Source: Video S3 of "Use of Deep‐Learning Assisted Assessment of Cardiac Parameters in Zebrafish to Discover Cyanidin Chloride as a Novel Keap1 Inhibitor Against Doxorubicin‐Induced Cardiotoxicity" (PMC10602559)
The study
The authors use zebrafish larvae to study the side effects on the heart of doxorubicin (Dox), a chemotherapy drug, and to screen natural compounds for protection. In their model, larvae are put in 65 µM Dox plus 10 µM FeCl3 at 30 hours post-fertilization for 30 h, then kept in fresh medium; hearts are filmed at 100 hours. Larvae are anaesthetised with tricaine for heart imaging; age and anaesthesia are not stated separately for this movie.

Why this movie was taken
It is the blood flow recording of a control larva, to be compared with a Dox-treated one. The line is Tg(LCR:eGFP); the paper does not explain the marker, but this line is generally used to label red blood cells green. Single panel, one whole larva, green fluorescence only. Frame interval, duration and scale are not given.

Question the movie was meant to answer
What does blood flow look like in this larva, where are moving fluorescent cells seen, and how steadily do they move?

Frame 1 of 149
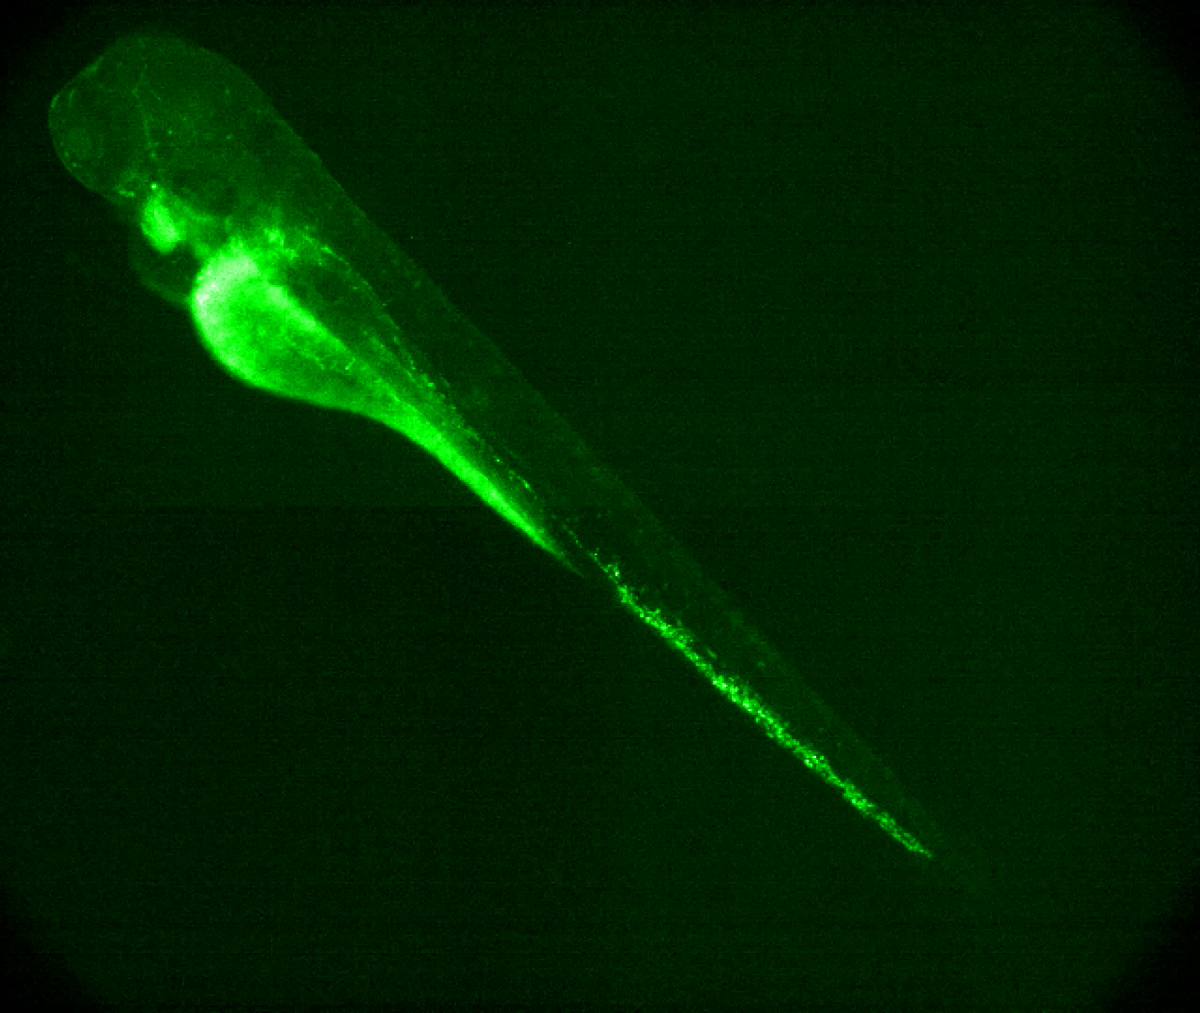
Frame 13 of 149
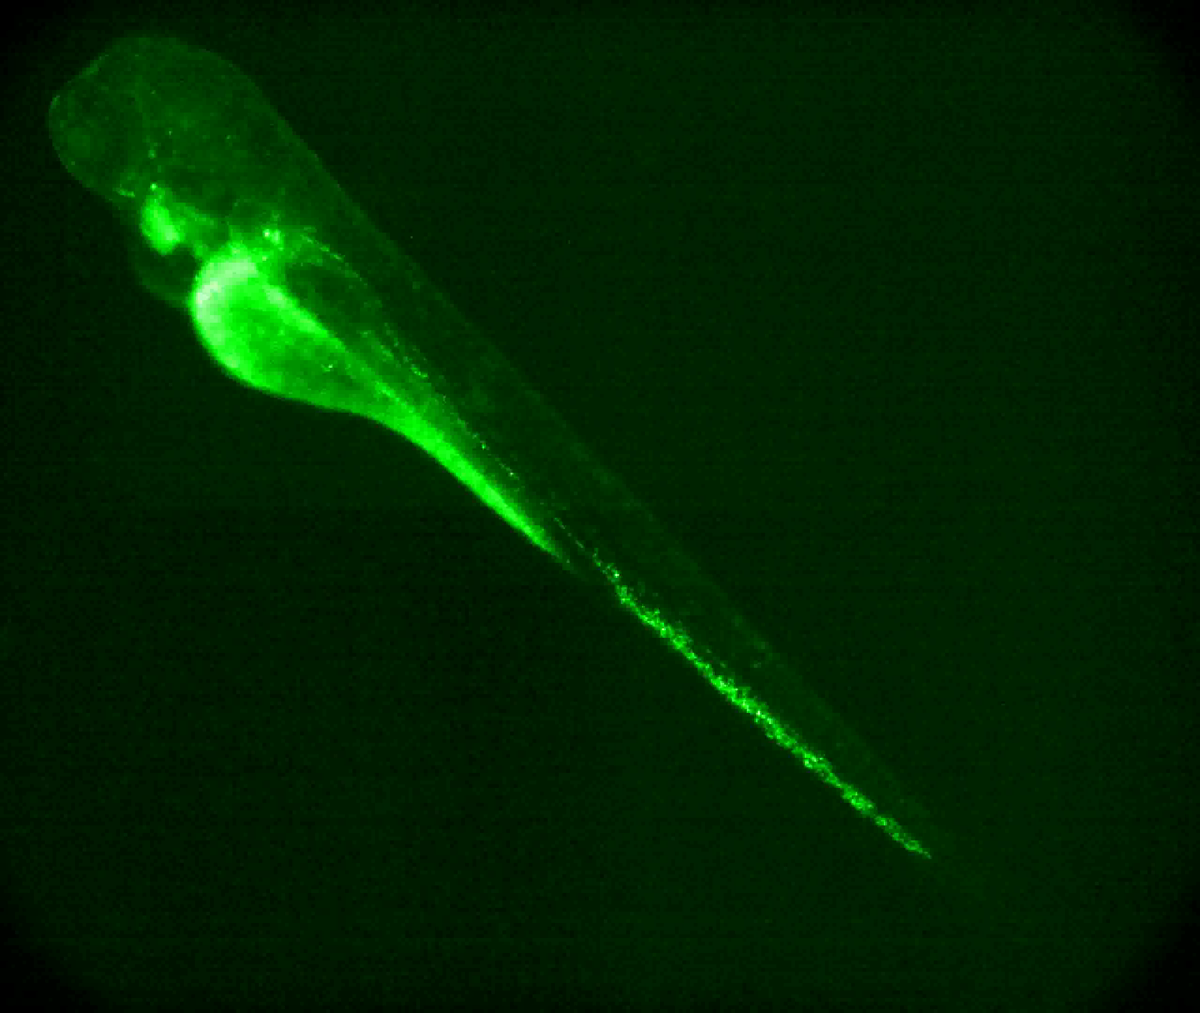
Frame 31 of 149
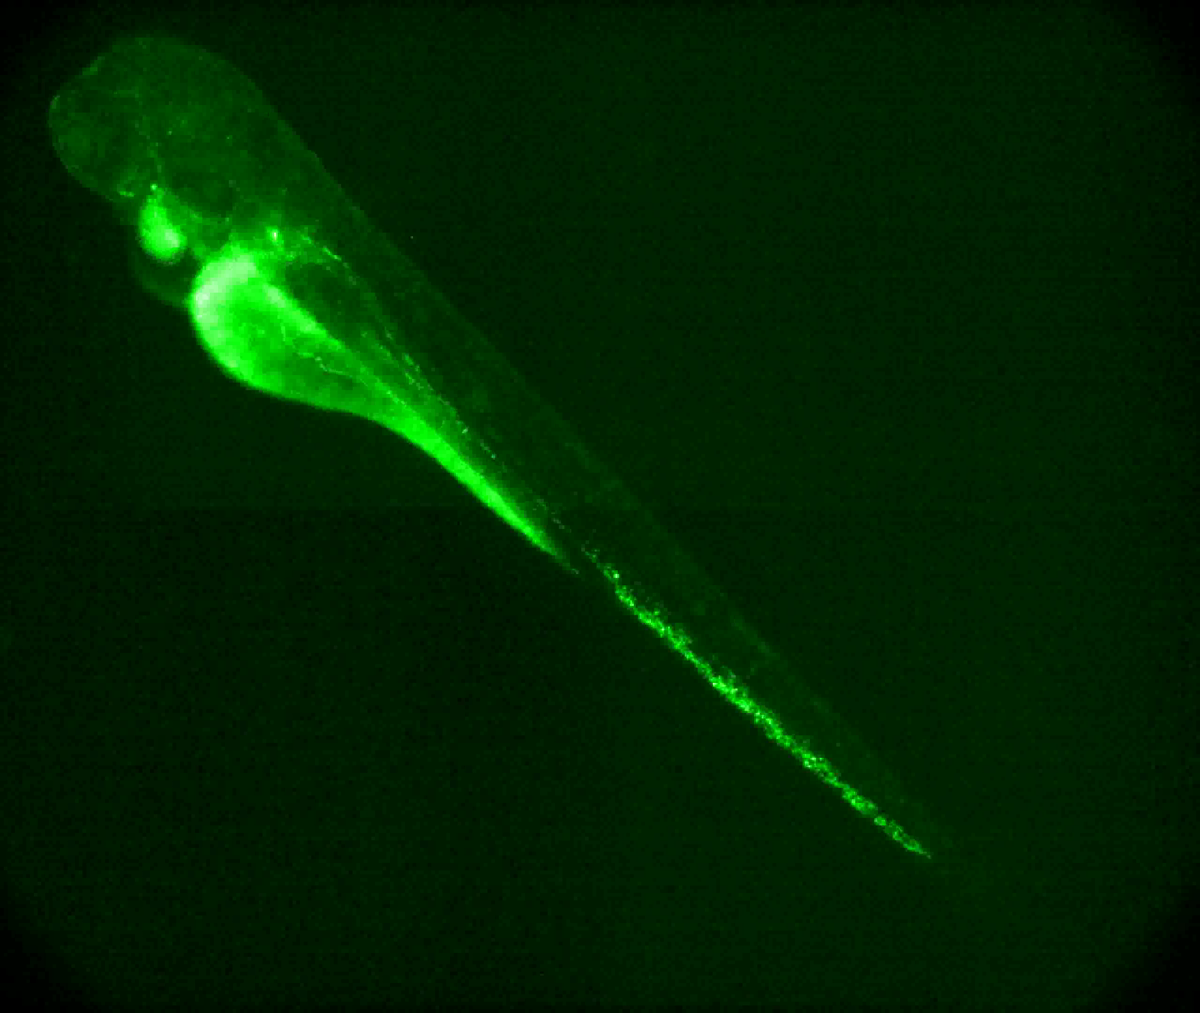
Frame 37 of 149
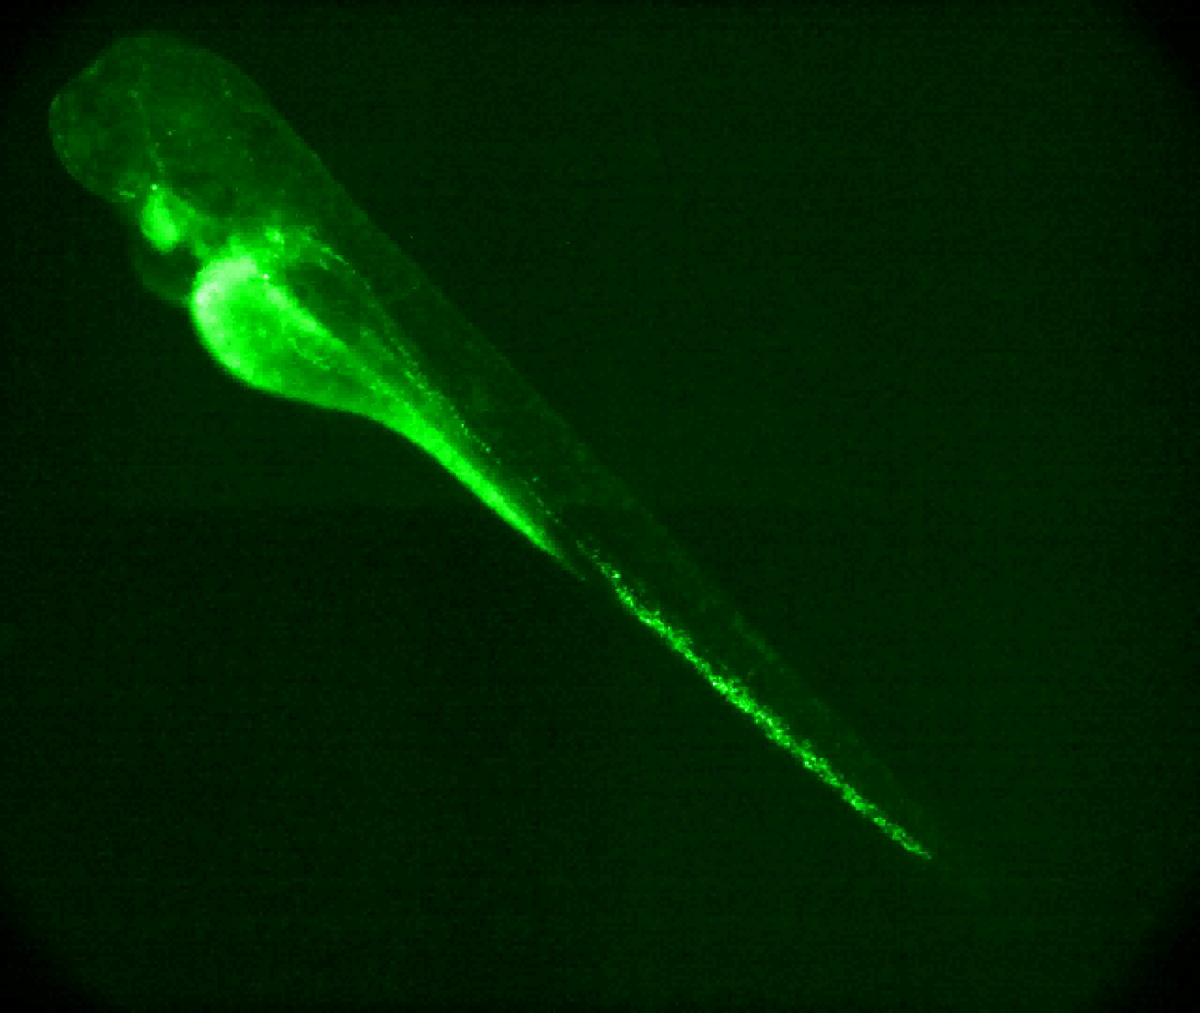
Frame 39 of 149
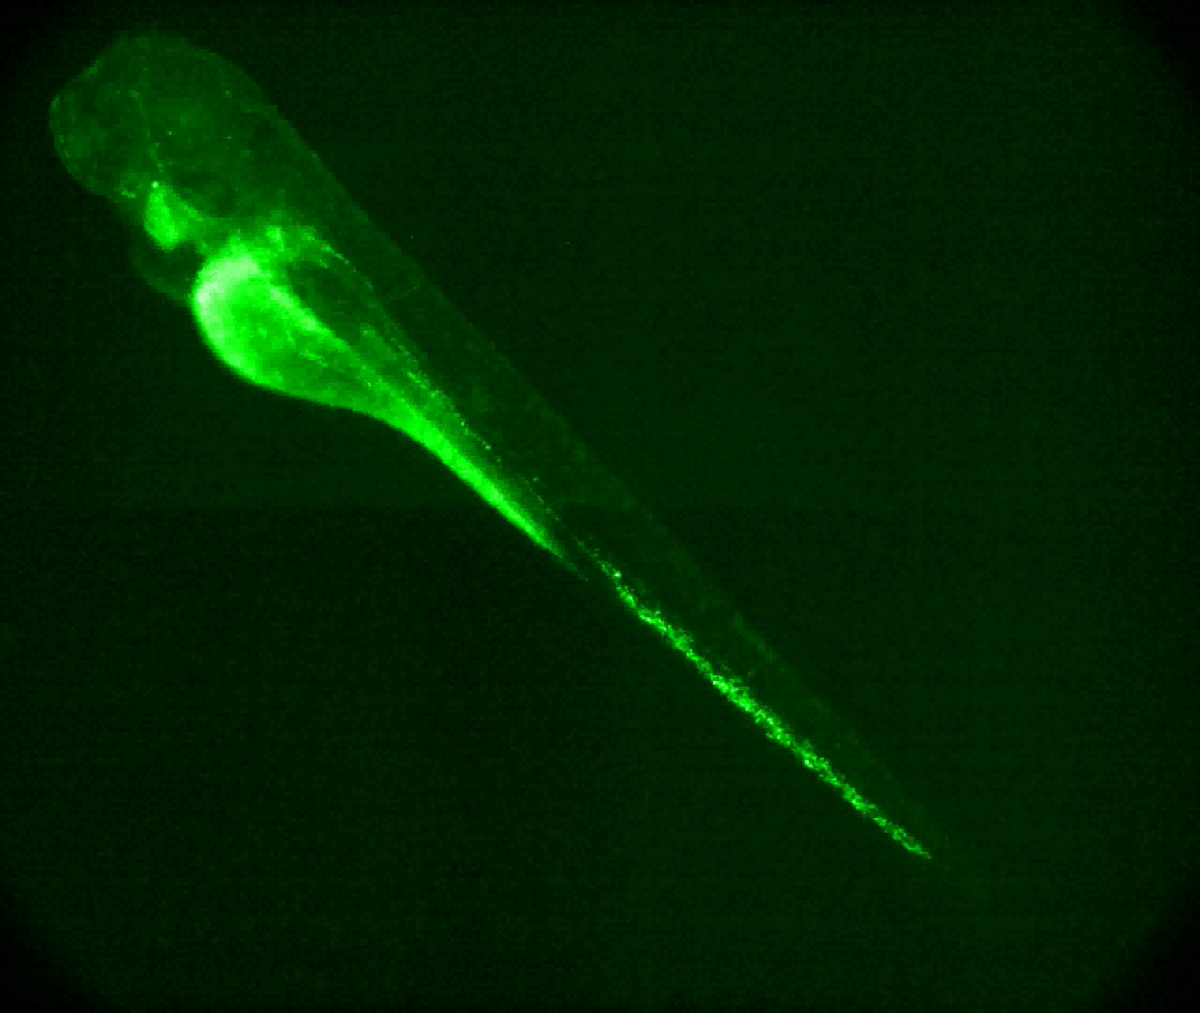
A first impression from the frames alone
This larva may be the doxorubicin-treated one, not the control. Frames: the heart beats, but venous cells creep headward by only about 1 to 1.5% of body length per beat, aortic cells are sparse, and a dark pericardial gap separates heart and yolk throughout. The paper's other flow movie, as described in my notes, shows about 6% per beat and a full aorta. Established: doxorubicin weakens pumping and can cause pericardial oedema. Inference: the file order may be misleading. Anaesthesia or animal variation could also explain slow flow in one larva.

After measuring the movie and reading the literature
The slow-flow larva is probably the drug-treated one
Of the paper's two blood flow films, the one provisionally filed as the healthy larva is the one with nearly stalled, pooled blood and fluid around the heart, so it is very probably the doxorubicin-treated larva the paper already describes.

What cannot be tested comes first: no label ties either flow file to its caption, and each condition has one larva. The identity of this file is an inference from two movies.

A larva harmed by doxorubicin should pump weakly, collect fluid around the heart and move its blood slowly. The first reader saw those signs in a movie provisionally filed as the control. The measurements agree. Every third frame repeats in both flow movies, so 91 unique frames of each were used, corrected for twitching. In the trunk vein, cells in this larva drift headward at 1.1 to 2.3 pixels per frame in 9 of 9 windows; in s005 they run at 8.2 to 10.6 in 9 of 9. Per beat that is roughly 1 to 1.5% against about 7% of body length, close to the reader's figures. In the tail vein the medians are 0.21 and 5.4, about 26-fold apart, though 70% of this larva's tail signal is a fixed pattern and some cells may be resident. Tail arterial cells are few and about 7-fold slower. A dark space bounded by an outer wall lies below the heart in 91 of 91 frames, against 2 to 6 of 91 in s005. A dip between heart and yolk also appears in 52 of 91 frames of s005, so that sign alone is not specific.

The paper reports oedema and reduced peripheral flow after doxorubicin, with S3 as control and S4 as treated, and its labelled stills show the fluid gap only in the treated larva. File numbers carry little weight: figure files are numbered out of order and the links have no video number. If this file were the control, the treated larva would be the brisk, oedema-free one, against the paper. I put S4 at about 93%.

Evidence against: the beat here is not slower than in s005 (8.3 against 8.9 frames), while the paper reports a lower mean rate and its treated-looking heart movie beats more slowly. Group overlap and unknown frame rates soften this. Oedema is milder than in s003. The captions also contain an apparent error in the transgenic line, so an author swap is possible.

Seen: slow flow, sparse arterial cells, a pericardial gap. Untested: that doxorubicin caused them in this larva, and how. None of it is new: the source states the effect, and a harpagoside study reports reduced flow with blood accumulating in the tail. The useful outcome is a caution: treat this file as probably S4, and recheck any finding that assumed it was the control.

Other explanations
1. The file is S3 and this control larva was sick, deeply anaesthetised or variable: about 4%. For: n = 1; the authors concede tricaine can affect flow; beat not slow. Against: s005 would then be the Dox larva with brisk flow and no oedema, contrary to the paper; deep anaesthesia would be expected to slow the beat.
2. Authors swapped labels or files: about 3%. For: S1 and S2 captions say cmyb:eGFP although the movies show glowing hearts and the Methods use cmlc2:eGFP for heart imaging. Against: no direct sign of a swap of the flow movies.
3. Slowness as a sampling artefact: under 1%. Same repeat pattern in both, continuous cell tracks, normalised to beats.
4. Resident labelled cells in the tail: probably contributes (70% fixed pattern), so the 26-fold tail figure may overstate the loss for circulating cells; it cannot explain the slow trunk vein or tail artery.
5. Gap as shadow or mounting angle: unlikely; an outer wall bounds it in 91 of 91 frames. Angle differences were not tested.

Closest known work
Nearest opened: PMC10602559 (the source; opened): states reduced peripheral flow and oedema after Dox; same experiment. Left over: speeds per beat and the link of file to caption.
PMC8867983 (harpagoside; opened): 100 µM doxorubicin from 1 dpf, scored at 3 dpf; pericardial oedema, reduced fractional shortening, decreased blood flow and increased blood accumulation in the tail, with tail vein speed assessed. Same phenotype; differs in dose, age and imaging. Nothing new remains at the level of phenotype.
PMC11117031 (visnagin review): listed in checks, not opened.

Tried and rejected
Raw region brightness for beating mixed with body twitches; registered principal components used. First registration failed on a library argument. Long-lag correlation without removing the temporal mean locked on to static pattern (0 to -1 px). Long lags lose signal in the fast movie, so lag 1 was used there and lags 4 and 8 in the slow one. Trunk artery speed was unmeasurable in both movies. Threshold heart areas were noisy and not used. A search for doxorubicin signal in yolk found nothing useful. My earlier statement that s005 has no heart-yolk gap was too strong and is withdrawn (dip in 52 of 91 frames).

